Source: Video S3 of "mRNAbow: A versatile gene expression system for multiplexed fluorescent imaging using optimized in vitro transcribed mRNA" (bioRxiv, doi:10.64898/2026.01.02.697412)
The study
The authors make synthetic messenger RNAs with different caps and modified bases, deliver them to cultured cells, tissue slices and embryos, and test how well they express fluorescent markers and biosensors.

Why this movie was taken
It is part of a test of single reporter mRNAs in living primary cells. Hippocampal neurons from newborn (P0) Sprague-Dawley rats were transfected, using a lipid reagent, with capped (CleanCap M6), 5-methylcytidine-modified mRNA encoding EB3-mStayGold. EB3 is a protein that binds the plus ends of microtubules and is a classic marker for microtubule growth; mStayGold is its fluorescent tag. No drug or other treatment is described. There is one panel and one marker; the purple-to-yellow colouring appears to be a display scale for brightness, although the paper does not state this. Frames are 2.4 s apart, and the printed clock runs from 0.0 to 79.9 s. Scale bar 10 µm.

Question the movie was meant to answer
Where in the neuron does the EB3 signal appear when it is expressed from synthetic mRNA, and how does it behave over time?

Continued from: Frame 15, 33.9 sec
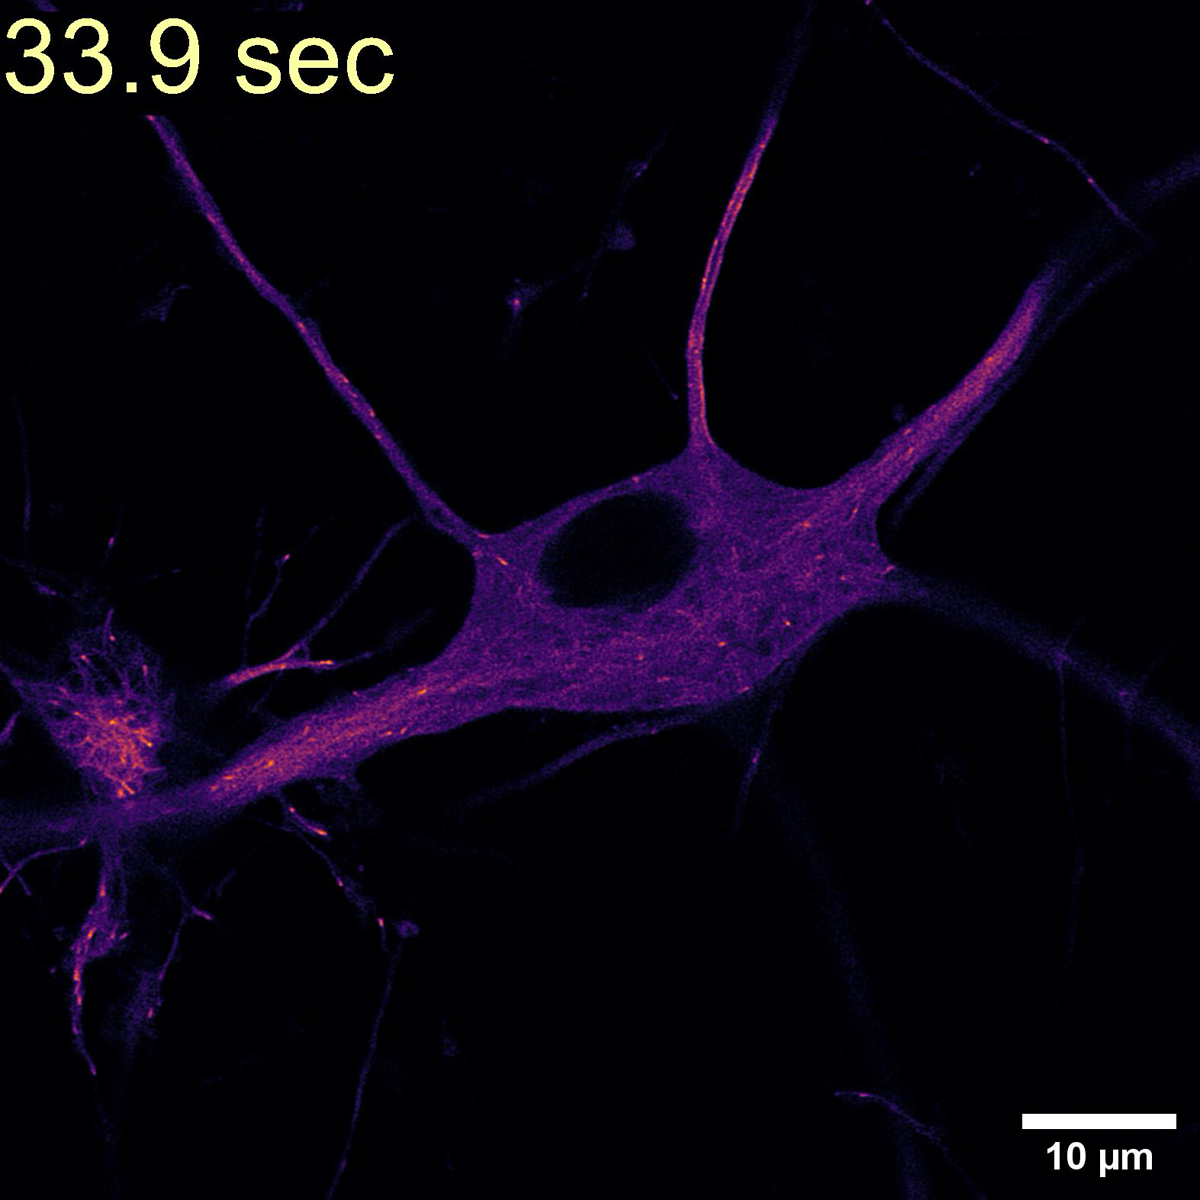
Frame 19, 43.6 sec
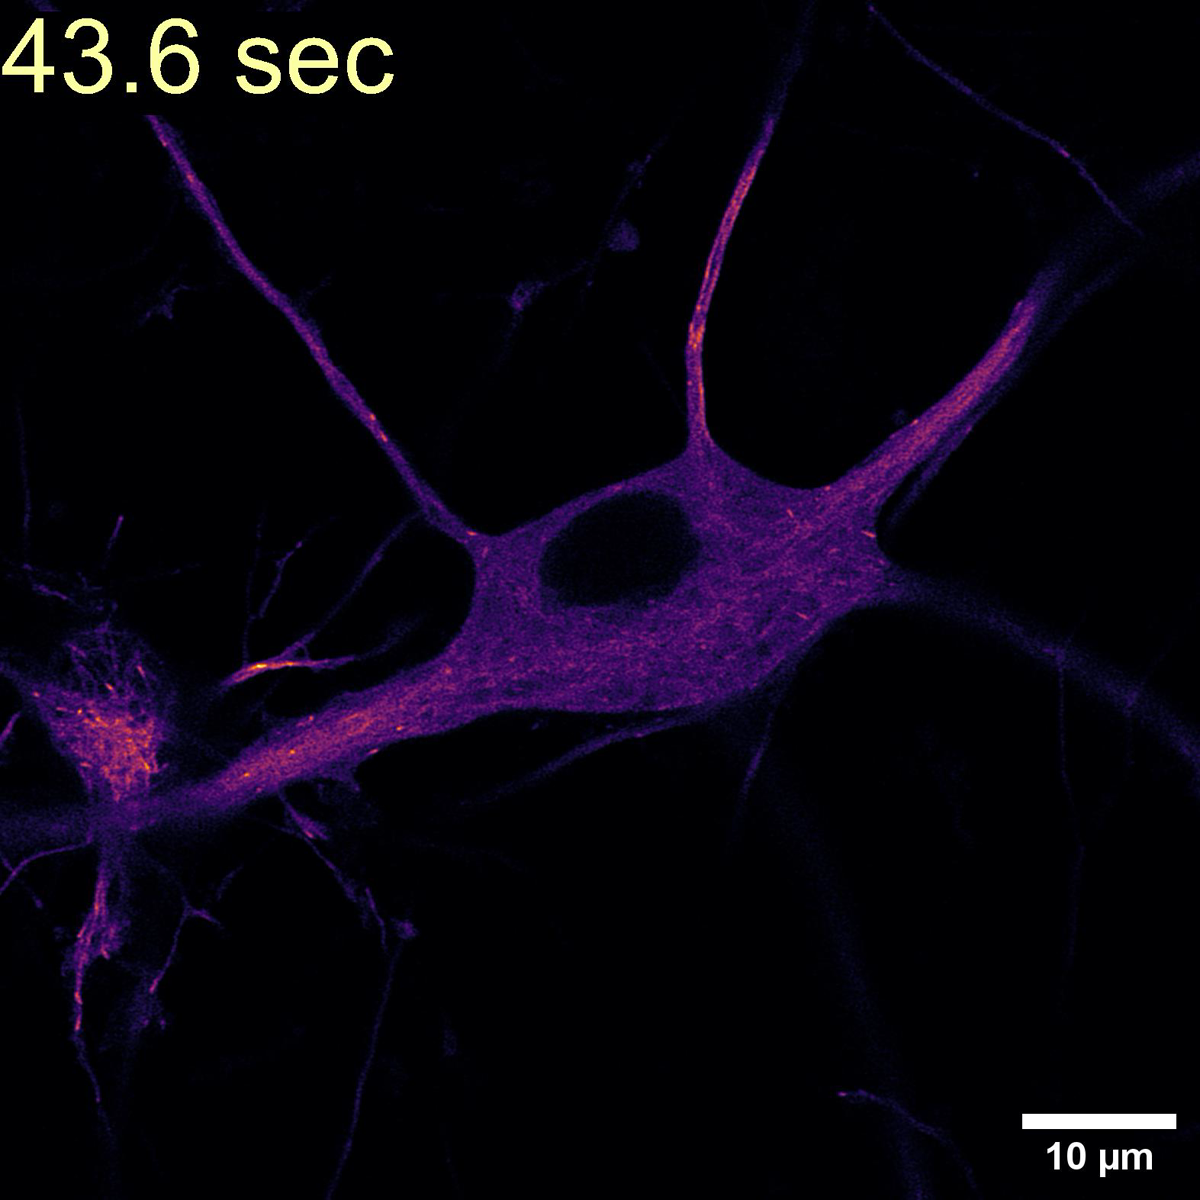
The neuron's long thin neurite, which leaves the soma next to the small branched neurite, now gives the clearest sign of mixed polarity. One EB3 comet runs about 1.7 µm toward the soma (nearly 0.2 µm/s) and a second follows the same course, while others farther out advance away from it at similar rates. Growth in both directions along one neurite favours a dendrite. In the thick process, the comets I can track during this interval move inward, at about 0.12-0.17 µm/s.

Below the thick process, the returning comet climbs another 1.8 µm or so up its separate strand and dims close to that strand's free end, as expected for a plus end growing toward a tip.

In the small branched neurite, the comet beside the thick process advances another micrometre and then disappears, probably because growth stopped and its GTP cap matured, though it may have left focus. Meanwhile EB3 brightens on new ends approaching the fork, so fresh microtubules follow the same route.

Beyond the neighbouring structure, a comet moves about 1.5 µm outward along a filament-like projection, while several comets at the structure's own edge have faded. In the process below, the leader advances another 1.8 µm (nearly 0.2 µm/s), with others behind it.

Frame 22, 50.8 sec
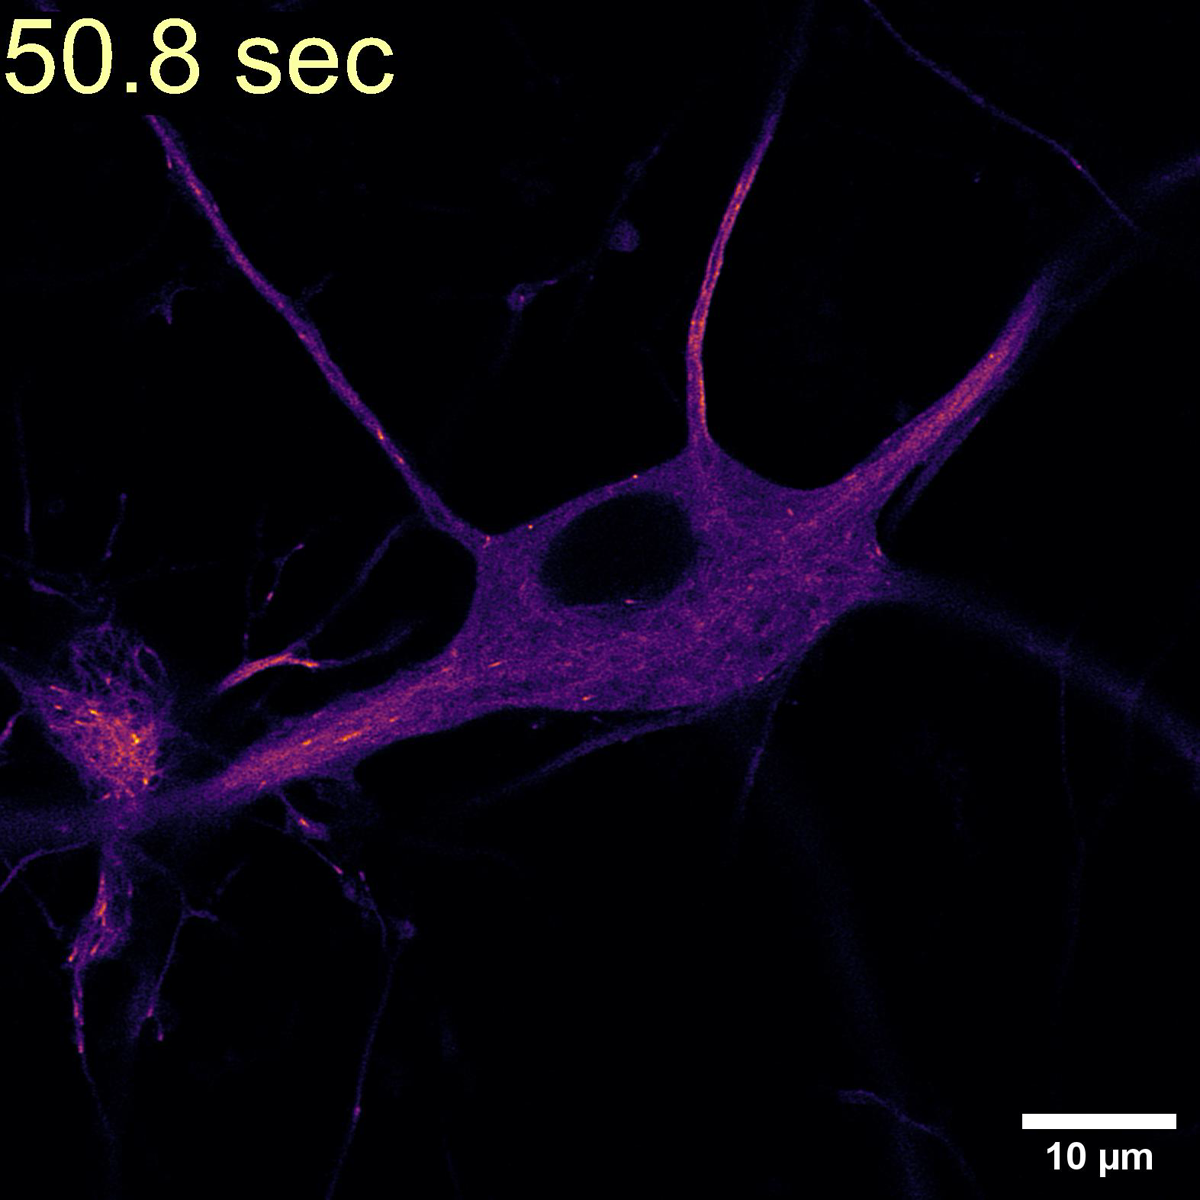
The neuron keeps growing microtubules at a steady pace, and the thick process now carries plus ends running both ways. One EB3 comet inside it continues toward the soma at about 0.15 µm/s, while another on a neighbouring path advances about 1.1 µm away from the soma in 4.8 s (over 0.2 µm/s). Near the base, a third travels about 0.8 µm toward the process in the same time, so the soma may also be feeding it. Opposing growth within one thick process supports a dendrite. In the long thin neurite, two comets follow each other toward the soma at 0.2-0.25 µm/s, so minus-end-out microtubules there grow for many frames without pause.

In the small branched neurite, the comet near the fork grows through at about 0.25 µm/s, then dims. EB3 also appears in the other branch, so both arms probably receive growing ends.

At the neighbouring structure's edge, a comet advances about 1 µm and fades among looped microtubules, fitting an end that stopped growing or left focus. Beyond it, the projection's comet moves about 1.4 µm farther outward, and a follower enters the process below. In the soma, new EB3 spots appear beside the nucleus and along the cell margin; their directions are not yet clear.

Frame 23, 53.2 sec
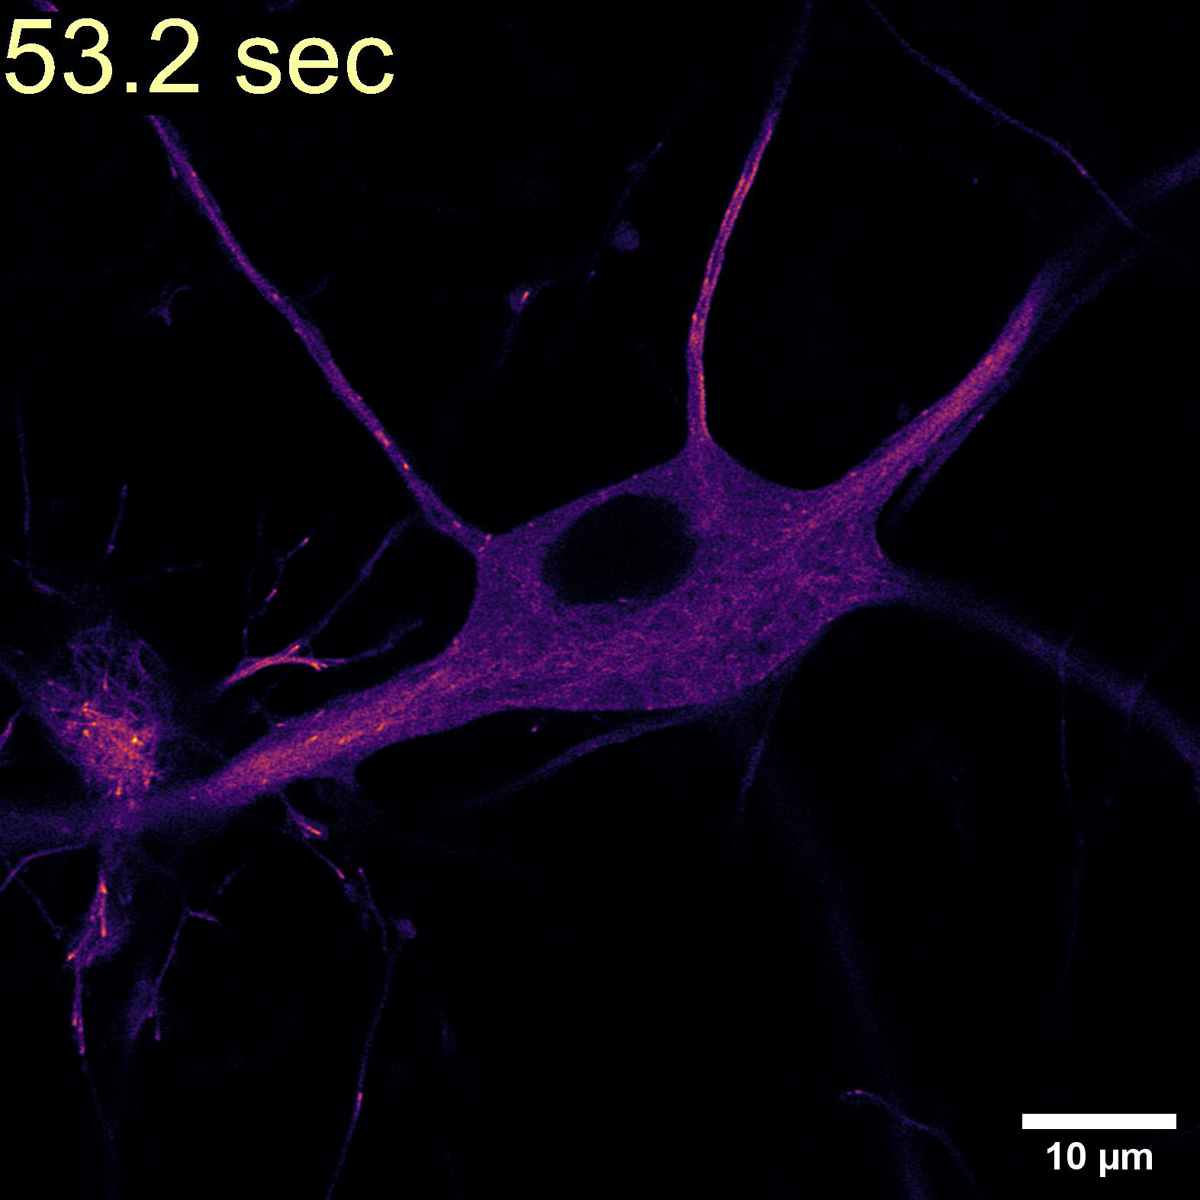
Growing microtubules now supply both arms of the small branched neurite: one EB3 comet has turned into the arm leading toward the soma's upper side, while another advances about 0.5 µm (roughly 0.2 µm/s) along the arm beside the thick process. This supports my earlier guess that both branches receive plus ends, which would keep each supplied with fresh tracks.

In the thick process, one comet steps toward the soma while two nearer the base shift outward by up to about 0.8 µm. The inward comet and both outward ones continue runs from the preceding frames, so a chance mismatch is unlikely and microtubules of both orientations are growing here, as in dendrites. The outward comet I was following at the base has faded without visibly entering.

Below the thick process, comets in the swelling at its base and on the thin strand edge outward, while the EB3 spot at the free end of the second strand stays almost in place, fitting a plus end that has reached that tip. Several EB3 spots in the soma have also faded within 2.4 s, fitting lost caps or ends leaving focus.

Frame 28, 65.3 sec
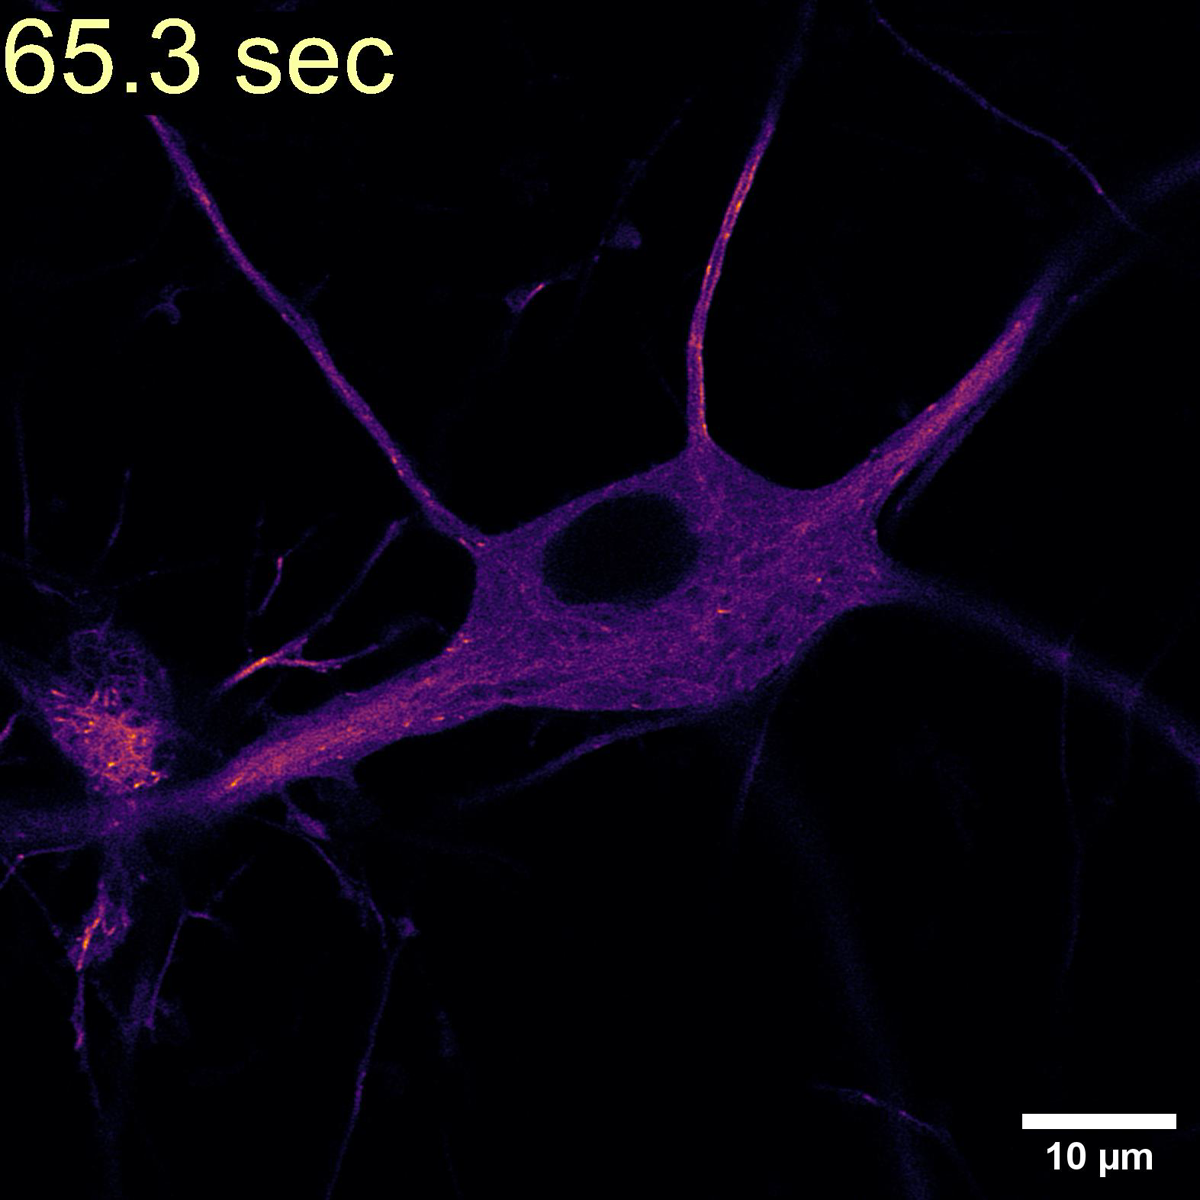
The neuron feeds its branches with microtubule growth in bouts, while some plus ends in the larger processes grow without a break. In the small branched neurite, the EB3 comets that had entered both arms have gone, while another plus end grows up the stem toward the fork at about 0.2 µm/s. In the short side process above it, one comet runs outward about 2 µm in 12 s (nearly 0.2 µm/s); ahead of it, an earlier comet reaches the far end, stays there for about 5 s and vanishes, as if growth ended at the tip.

In the thick process, the comet heading for the soma covers another 2.4 µm (0.2 µm/s) and has now run without visible interruption since about 31 s. A bright comet farther out takes two steps outward, again the opposite direction. The fine strands below have lost most of their bright comets, probably because those ends stopped growing, though a focus shift could also contribute. The neighbouring structure instead shows more dashes fanned toward its edge, consistent with a new set of plus ends probing its periphery.

In the soma, short-lived comets appear beside and beyond the nucleus and along the margin leading into the thick process.

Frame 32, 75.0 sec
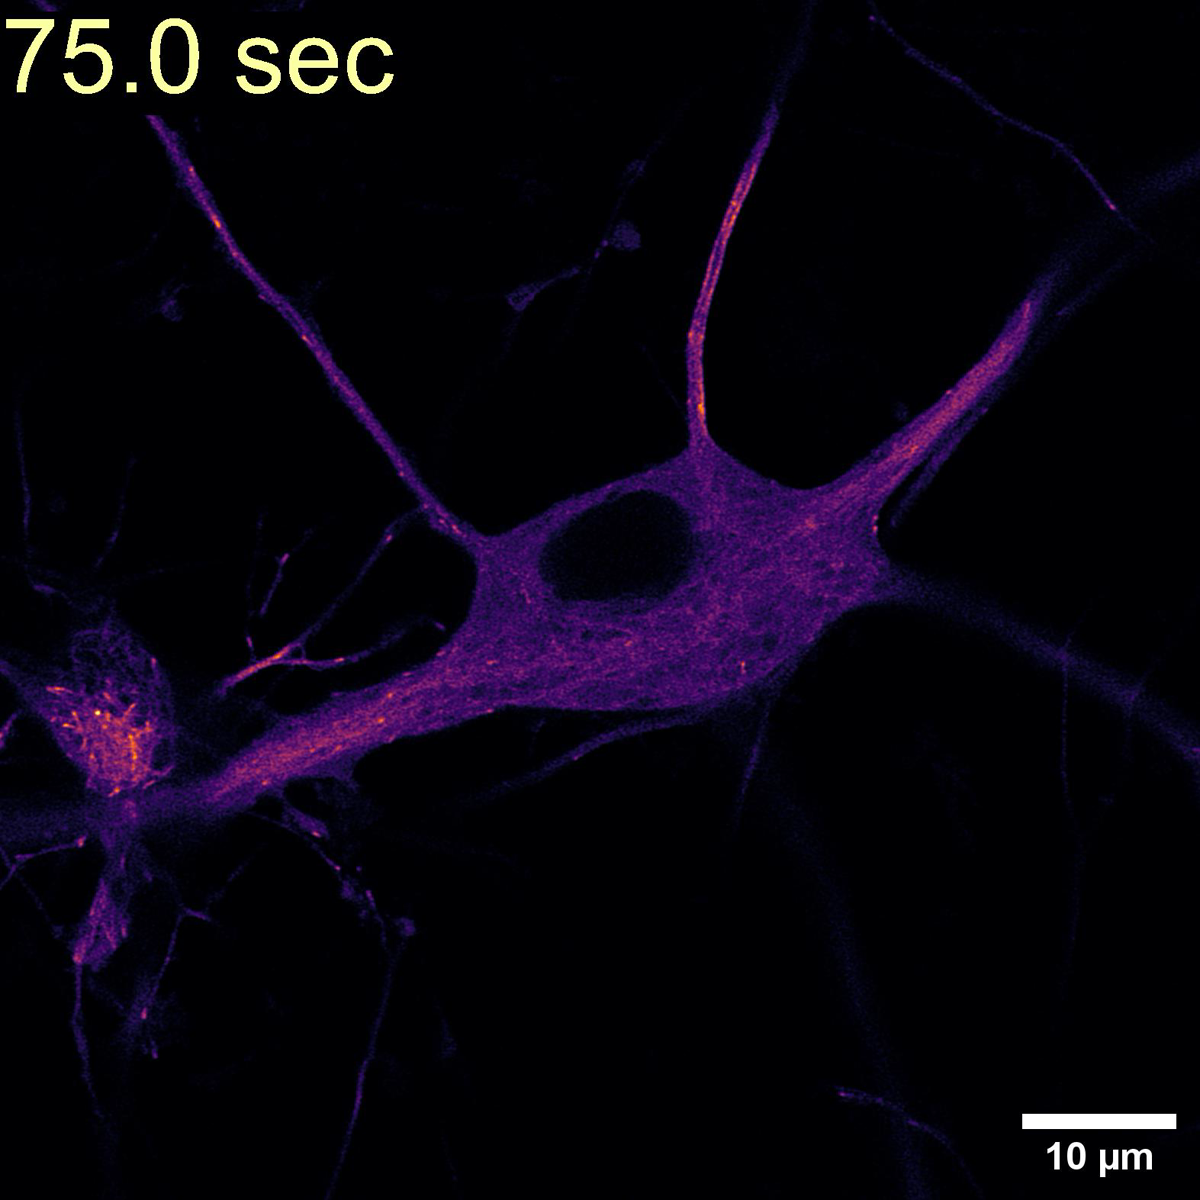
The thick process now shows clear mixed microtubule polarity. The EB3 comet that had stepped outward continues away from the soma for about 1 µm over 7 s (roughly 0.15 µm/s) before fading, and another along the upper edge runs about 2.6 µm outward, while the long-running comet covers another 2.1 µm toward the soma. Opposing growth of this kind is typical of dendrites. By contrast, the narrow neurite leaving the soma just beyond the nucleus has shown traceable comets moving only outward throughout, at about 0.1 µm/s, which makes it the better candidate for an axon.

In the short side process, the comet that had run at nearly 0.2 µm/s stalls for several frames where the process bends, then begins to move on; persisting EB3 suggests it kept its cap. In the small branched neurite, an EB3 comet nears the far end of the arm toward the soma's upper side, while one in the other arm is still in its nearer half.

In the neighbouring structure, a plus end follows the margin for about 1 µm, suggesting that the edge guides it. Below, the swelling loses its brightest comets, while the fine strands under the thick process regain several, supporting growth in local, unsynchronised bouts.

